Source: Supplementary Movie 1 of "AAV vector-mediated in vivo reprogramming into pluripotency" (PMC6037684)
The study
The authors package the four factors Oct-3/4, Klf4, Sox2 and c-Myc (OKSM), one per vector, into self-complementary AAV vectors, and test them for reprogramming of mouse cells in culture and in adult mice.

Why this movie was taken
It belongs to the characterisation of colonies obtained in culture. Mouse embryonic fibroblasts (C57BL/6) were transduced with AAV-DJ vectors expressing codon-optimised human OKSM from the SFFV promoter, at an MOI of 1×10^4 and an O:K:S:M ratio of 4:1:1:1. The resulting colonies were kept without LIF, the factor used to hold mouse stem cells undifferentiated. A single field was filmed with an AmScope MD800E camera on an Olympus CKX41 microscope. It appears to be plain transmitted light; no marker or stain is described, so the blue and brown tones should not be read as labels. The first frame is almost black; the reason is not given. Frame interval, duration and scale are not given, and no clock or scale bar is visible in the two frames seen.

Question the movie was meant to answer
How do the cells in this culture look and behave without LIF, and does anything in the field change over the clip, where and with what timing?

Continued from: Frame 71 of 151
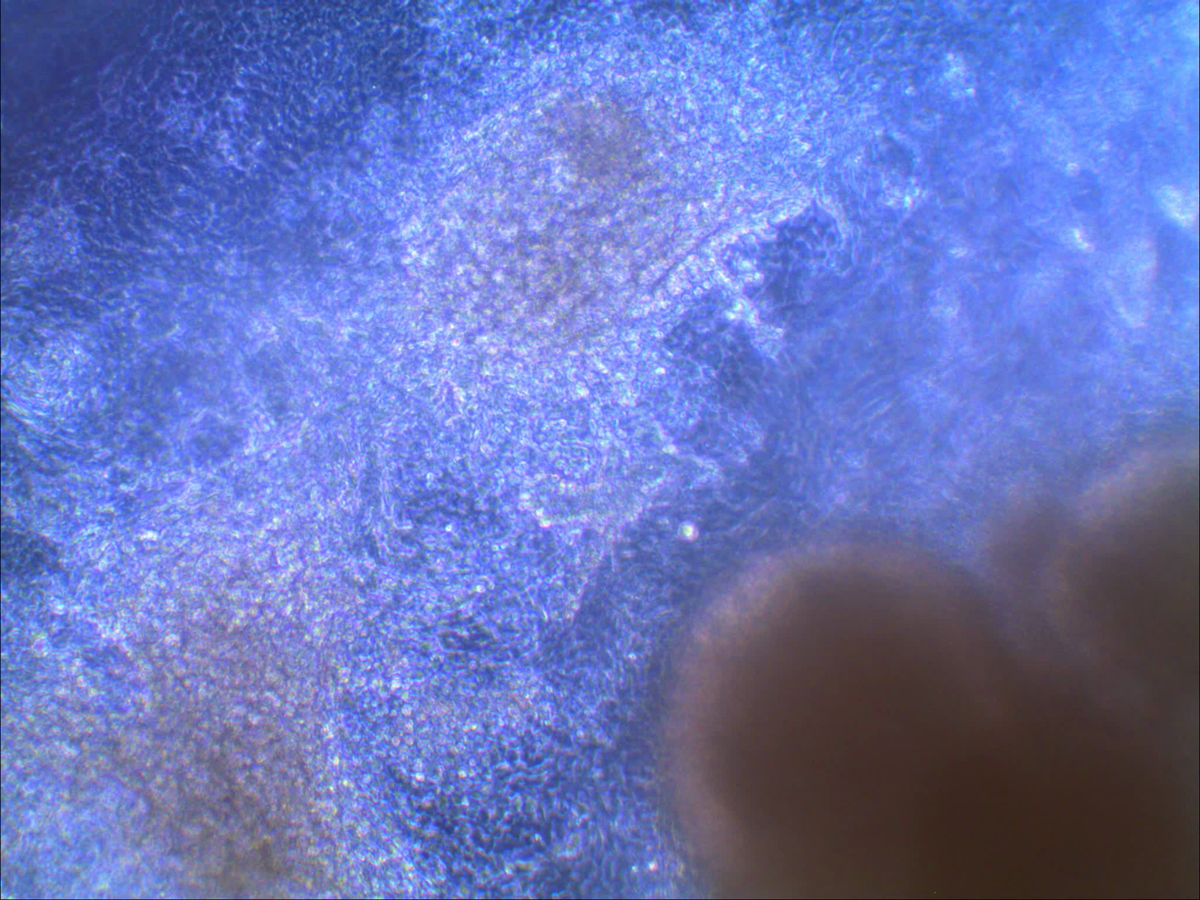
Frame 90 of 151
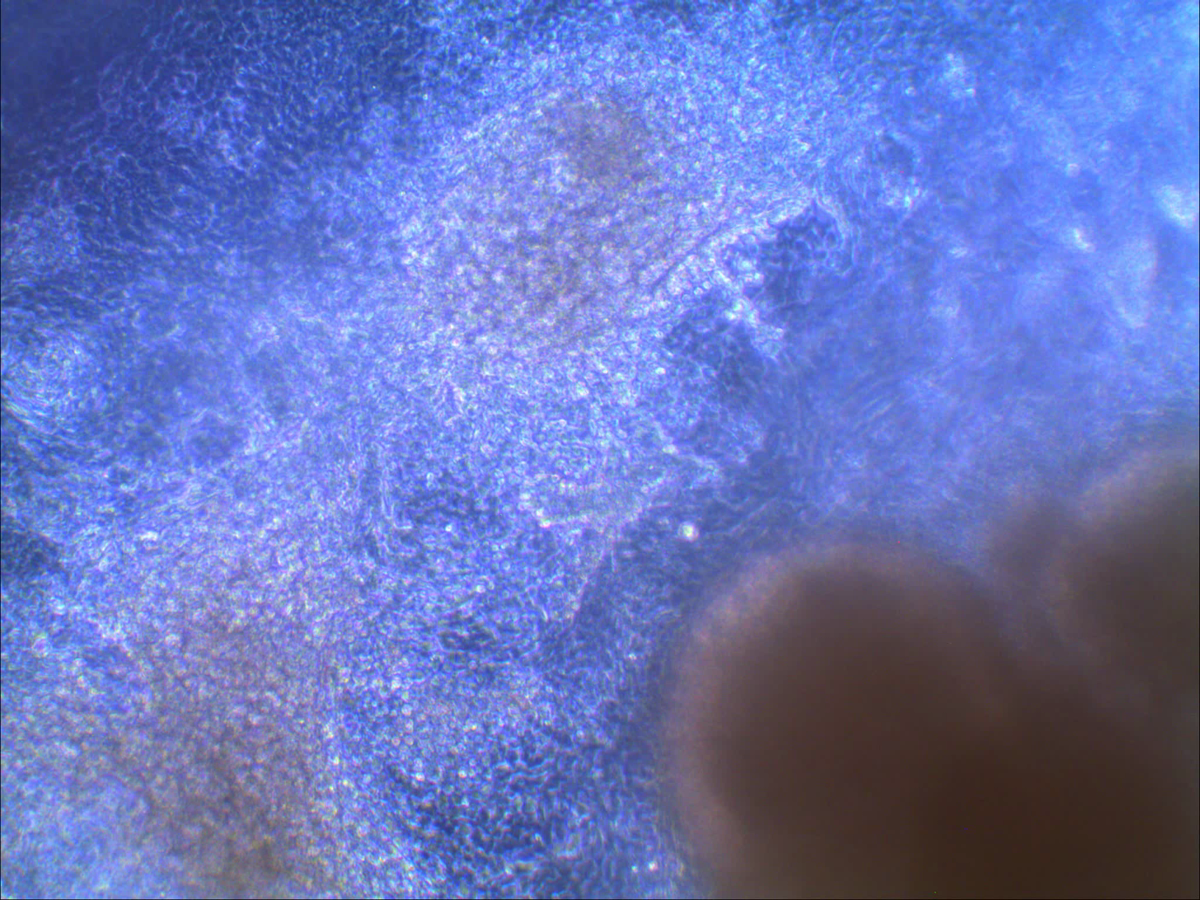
The sheet keeps beating at its earlier pace, with two full contractions. The first falls within the predicted window: at frame 72 the mound beside the ragged edge and the bridge smear, at 73 the farther mound is drawn strongly toward the bridge, and by 74 the cells are nearly back, with only a trace of bending left in the folds. After a rest, the second begins at 84 in the near mound and bridge and reaches its largest displacement in the farther mound at 85, while cells toward the ragged edge stay mostly sharp. By 86 to 87 the cells are beside the same neighbours, and they hold there at 90.

The last intervals are about 11, 11, 10 and 12 frames, so the rhythm is fairly steady. Spontaneously depolarising cells, probably cardiomyocyte-like, would explain such pacing without an outside stimulus, with electrical coupling or simple mechanical pull carrying the movement across both mounds. The aggregate keeps its lobes and cleft through both beats, so it is neither visibly dragged nor contracting.

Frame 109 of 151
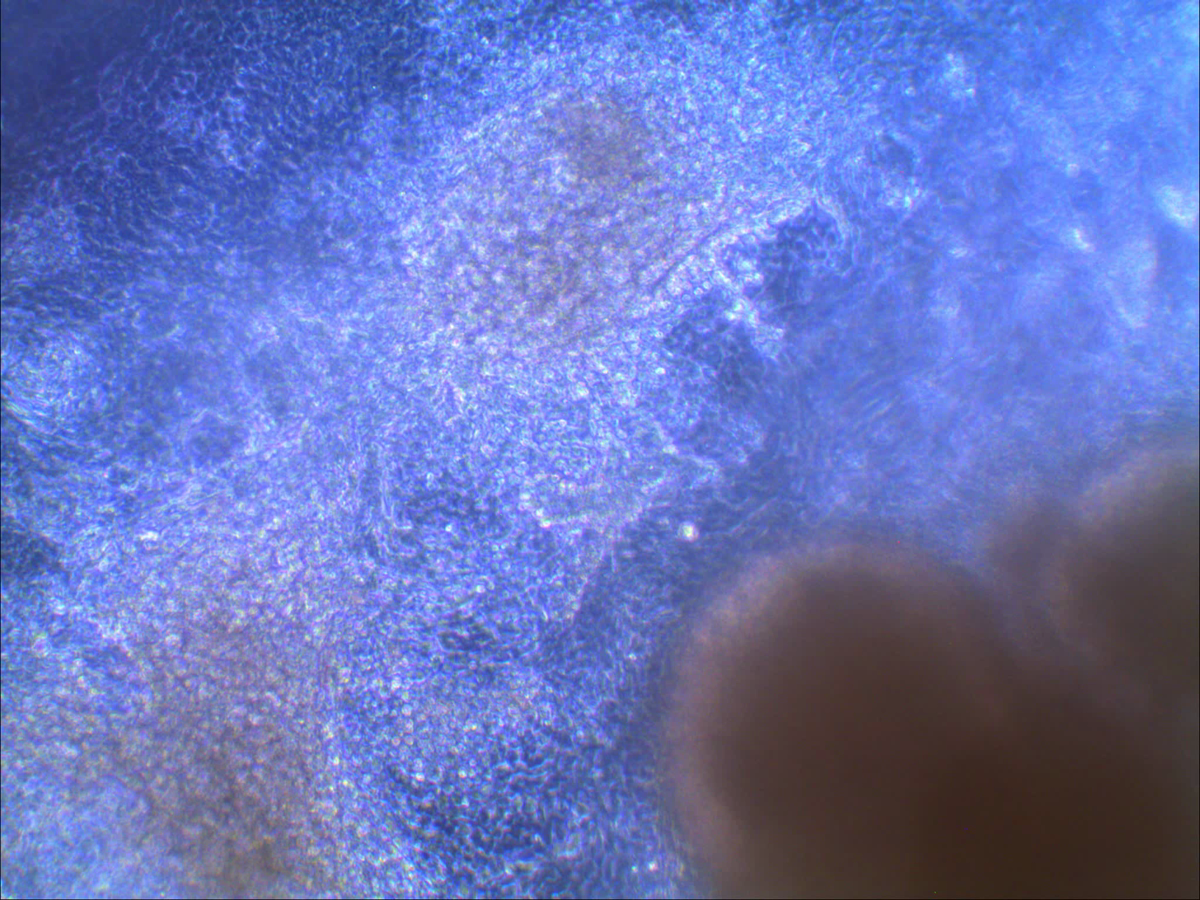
The sheet beats twice more, at full strength and on time. From rest through frame 93, the mound beside the ragged edge and the bridge streak at 94, the farther mound is drawn toward the bridge and the folds bow at 95, and by 96 the cells are almost back beside the same neighbours. The next beat starts at 104, reaches its largest displacement in the farther mound at 105, and is nearly relaxed by 106. Both come about 10 frames after the beat before, so the pacing that began the clip continues without a gap. Equal timing and similar displacement from beat to beat suit spontaneously depolarising, probably cardiomyocyte-like cells that refill their calcium stores fully during each rest.

By frame 109 the bridge, folds and ragged edge match frame 90. Repeated contraction has therefore left no visible lasting deformation, as expected of elastic, well-anchored tissue. The aggregate shows no movement.

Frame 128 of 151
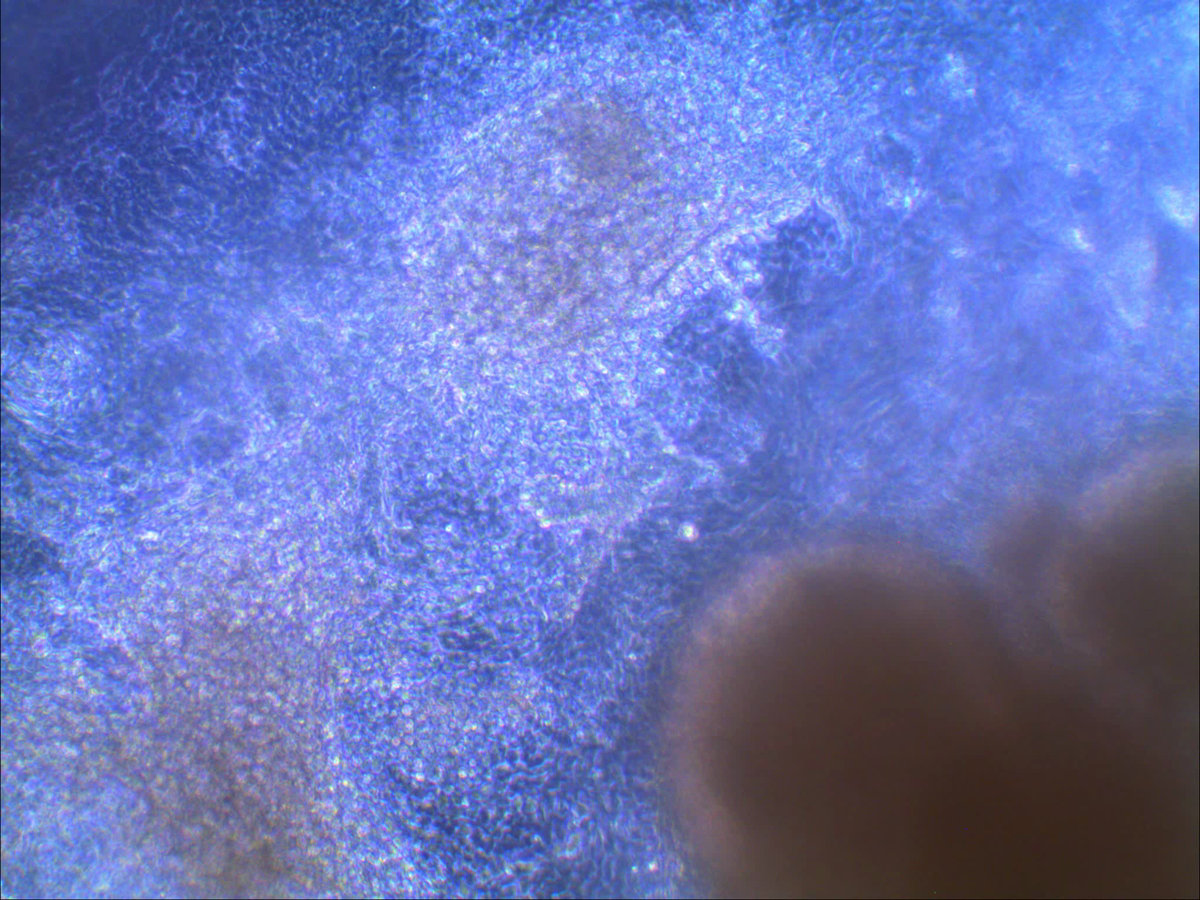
The sheet beats twice more and recovers each time. From rest at frame 112, the mound beside the ragged edge begins to shift at 113; at 114 both mounds and the bridge are drawn toward each other, with cells in the upper part of the farther mound displaced about one cell width, and by 115 to 116 they settle back. The next beat is at 124, when the near mound and bridge are most displaced, and at 125 the farther mound still streaks, with bowed flank folds, while the near mound recovers; by 126 to 128 the cells are beside the same neighbours.

These beats come about 9 and 10 frames after the ones before, so the rhythm has been steady since frame 40. Because the two mounds approach each other at every beat, the contractile force lies in or between them and the bridge is being shortened, not simply swept along. Steady firing and complete recoil suit spontaneously depolarising, coupled cardiomyocyte-like cells in elastic tissue, though the movement alone cannot identify them. The aggregate stays still through both beats.

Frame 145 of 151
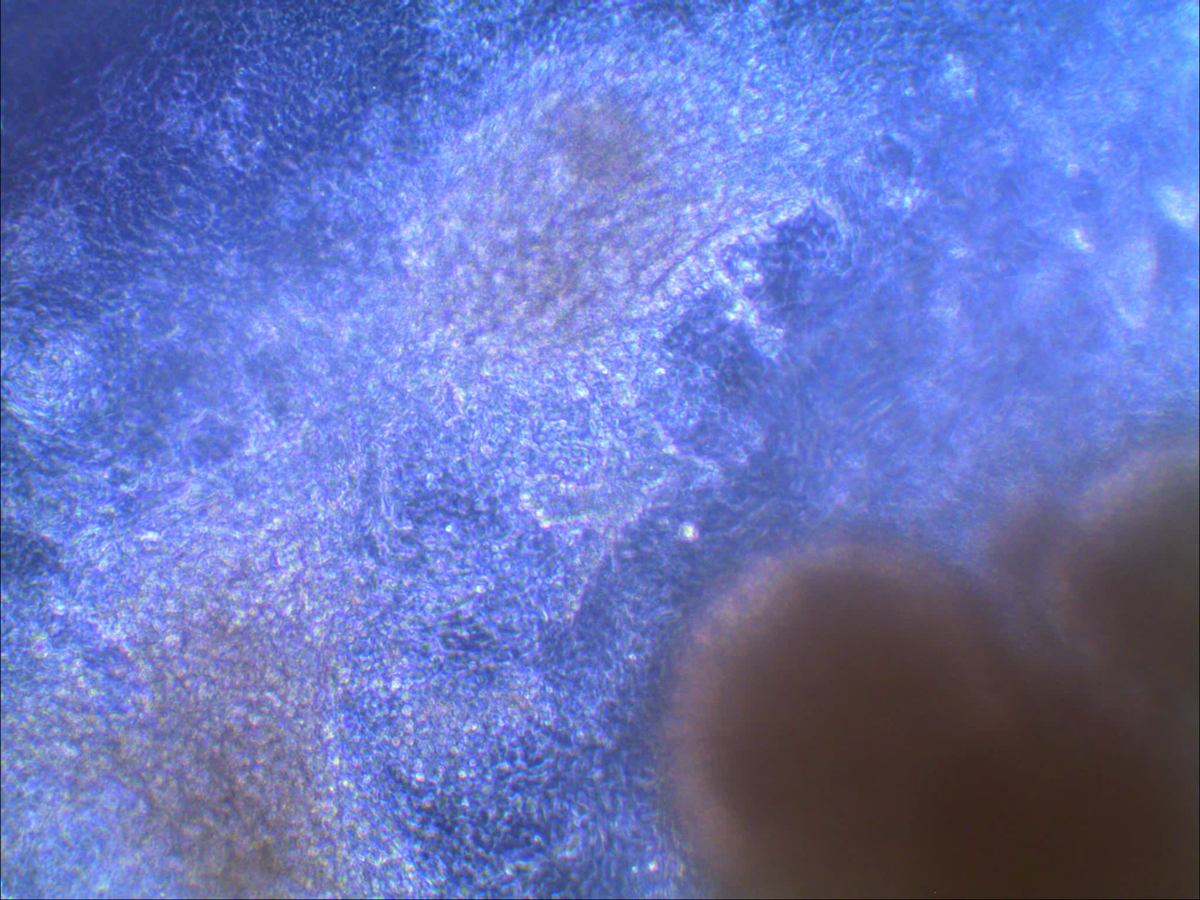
The sheet beats once more and begins another contraction. At frame 134 both mounds and the bridge smear along the usual oblique axis and the folds bow; at 135 the farther mound is still strongly displaced, and by 136 to 137 the cells are back beside the same neighbours. They rest through 144. At 145 the mound beside the ragged edge streaks lightly, while cells of the farther mound stay distinct and its flank folds are at rest.

The spacings, about 10 and 11 frames, keep the rhythm fairly steady. The head start of the near mound is not special to this beat: it has appeared to lead by a fraction of a frame throughout. Cells recorded on the same camera lines start together however far apart they lie, and the delay grows down the image by about one frame over its height, as line-by-line readout would produce. Real spread of excitation through coupled, probably cardiomyocyte-like cells is expected, but at this speed it cannot be separated from the camera. The aggregate stays still.

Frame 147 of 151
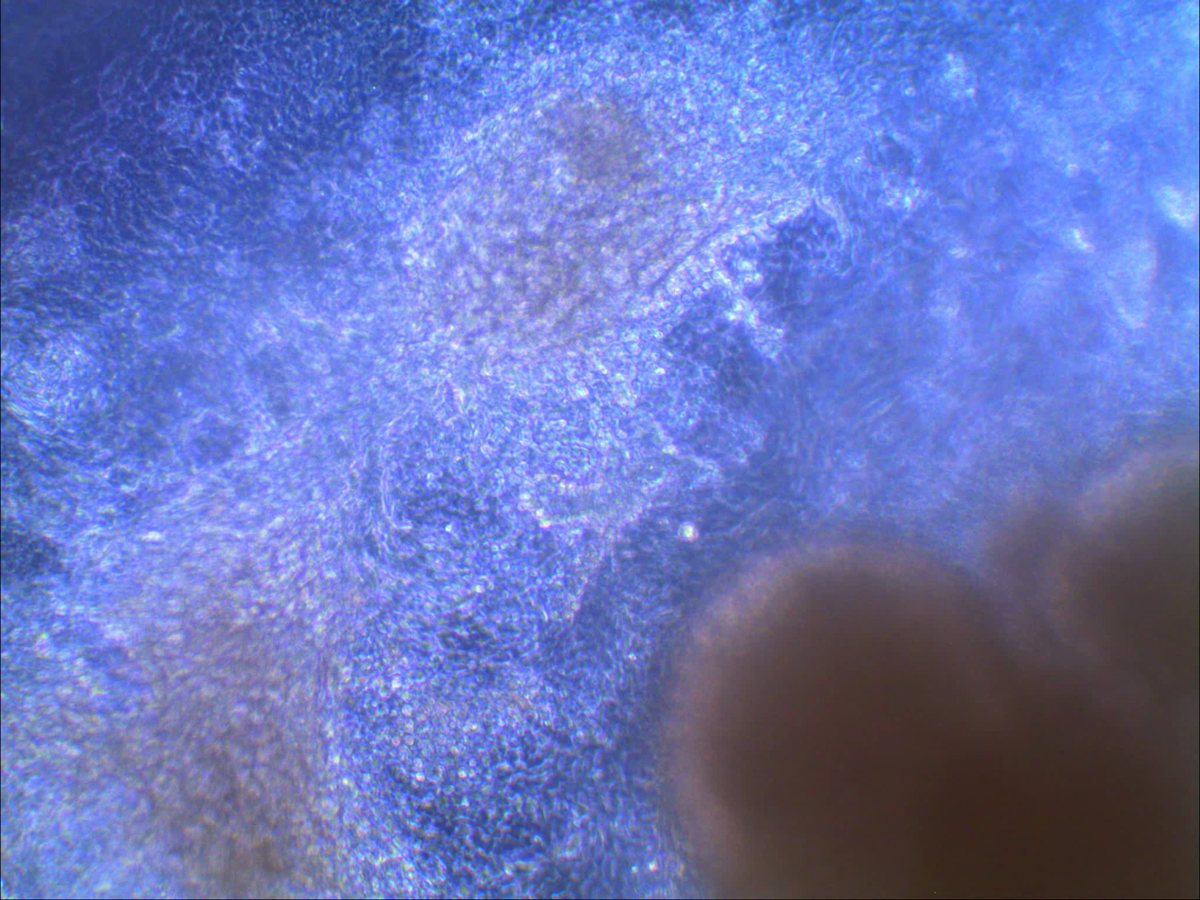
The beat that began at frame 145 now involves the whole contractile tissue. At 146 both mounds and the bridge are displaced toward each other, the farther mound by up to about one cell width, and the flank folds bow around the thin patch. By 147 cells of the near mound are mostly distinct again, while the farther mound still streaks and its folds remain partly bowed.

The near mound both starts and finishes first, by about the same fraction of a frame as in earlier beats. That is what a camera reading its image line by line would record even if both mounds moved at once, and the shift spans two frames here only because onset and recovery happened to straddle frame boundaries. The order therefore does not place the pacemaker. Gap-junction coupling of cardiomyocyte-like cells probably synchronises the mounds, and the opposing directions of movement suggest shortening across the bridge, although whether one or both mounds generate force cannot be told. The aggregate stays still.

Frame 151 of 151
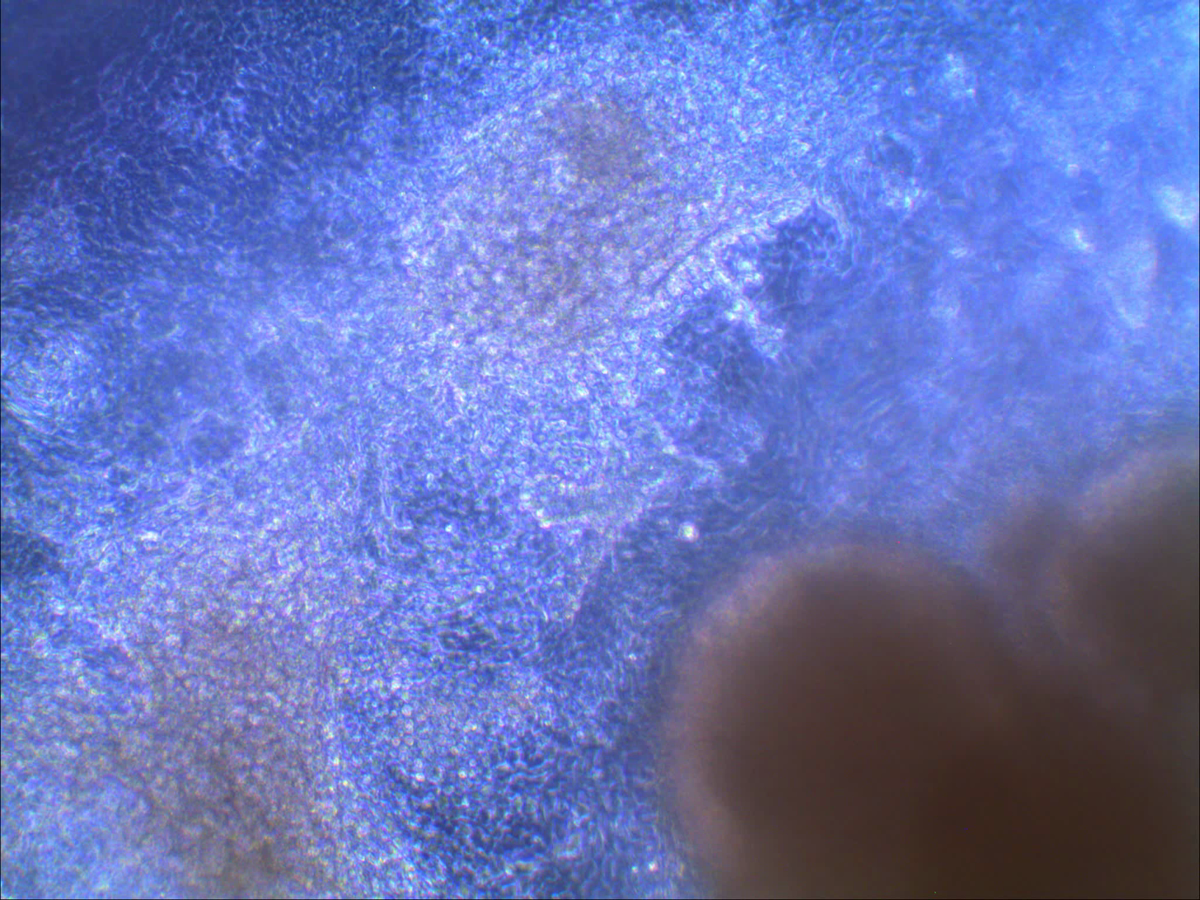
The sheet finishes this beat with a quick recoil and goes back to rest. At 147 cells of the farther mound were still streaked and its flank folds bowed; by 148 most of those cells are distinct again and the folds have straightened, and from 149 to 151 the cells stay beside the same neighbours. From onset at 145 the whole cycle took about three frames, roughly a quarter to a third of the usual 9-to-12-frame spacing. In cardiomyocytes, falling calcium releases the actomyosin, and stretched matrix and neighbours probably supply this recoil.

Over the clip, then, part of this LIF-free culture contracts spontaneously, repeatedly and reversibly, thirteen times in all, with one long pause between frames 20 and 40 where a beat was probably skipped. That fits differentiation into cardiomyocyte-like cells, though no marker confirms it. The near mound's slight lead recurs in beat after beat but follows the camera's line-by-line readout, so the site of the pacemaker and any conduction delay stay unknown. The aggregate shows no convincing contraction.

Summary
Part of this crowded, LIF-free culture behaves like a spontaneously beating tissue. From rest, two dense mounds are drawn toward each other across the bridge between them, cells in the upper farther mound moving about one cell width, while the folds beside the bridge bow. This happens thirteen times, at frames 6–8, 19–20, 40–41, 51–52, 62–63, 72–73, 84–85, 94–95, 104–105, 113–115, 124–125, 134–135 and 145–147. From frame 40 on, spacing is 9–12 frames, averaging 10.6. The one long gap, about 21 frames between 19 and 40, contains no contraction in any frame, so a beat was probably skipped. Each beat lasts about two to three frames, and the cells return beside the same neighbours, so the resting tissue matches at 25, 90 and 151. Cardiomyocyte-like cells are the likeliest motor: in such cells, spontaneous depolarisation raises calcium, actomyosin shortens, and gap junctions spread excitation. Stretched matrix and neighbours probably aid recoil. The thinner surrounding sheet stays mostly passive. The thick aggregate shows no convincing contraction; its small cleft changes follow steps in lighting and video compression.

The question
The movie answers partly. It shows clearly that, without LIF, the culture is a multilayered mix of packed mounds, a sheet with elongated cells and an opaque aggregate, and that the mounds and bridge contract rhythmically and recover. Comparing rest at 90 or 110 with contraction at 114 shows this best; 93–96 and 145–151 show beat cycles. The near-still surround argues against stage motion. Timing is known only in frames, so no beat rate can be given. Contraction fits differentiation toward cardiomyocytes, but no marker excludes other muscle; a second field filmed in the same study also beats and is likewise unmarked. Without a +LIF culture, the movie cannot show that LIF withdrawal caused it, nor that the starting colonies were pluripotent.

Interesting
1. The two mounds move in opposite directions, toward the bridge, in every beat, so the tissue between them shortens. Confidence is high for the movement. The mound beside the ragged edge always appears to lead by a fraction of a frame, but the delay follows camera lines, about one frame over the image height, so it is probably line-by-line readout (such cameras expose each row in turn, PMC10347156). It cannot locate the pacemaker. Fast calcium imaging, or refilming with the dish rotated, then cutting the bridge or blocking gap junctions, would separate readout, conduction and mechanical pull.

2. The rhythm is fairly steady, apart from one pause close to twice the usual interval, suggesting pacemaker-like cells whose firing or spread failed once. Confidence is high for the rhythm and moderate for the skip, since a brief recording stall could hide a beat. In mouse stem-cell-derived cardiomyocytes, raising HCN4 speeds spontaneous beating, and those cells' rate responds to the pacemaker-current blocker ivabradine (PMC4575154). Timed recording with HCN-channel or calcium-channel blockers, plus cardiac troponin T and HCN4 staining, would test pacing and identity.

3. The aggregate stays still while the nearby sheet beats. It may hold other lineages, lack electrical coupling, or hide weak contraction. Confidence is high that no convincing movement is visible, low on the cause. Sectioning it for lineage markers and calcium imaging of both tissues would distinguish these.

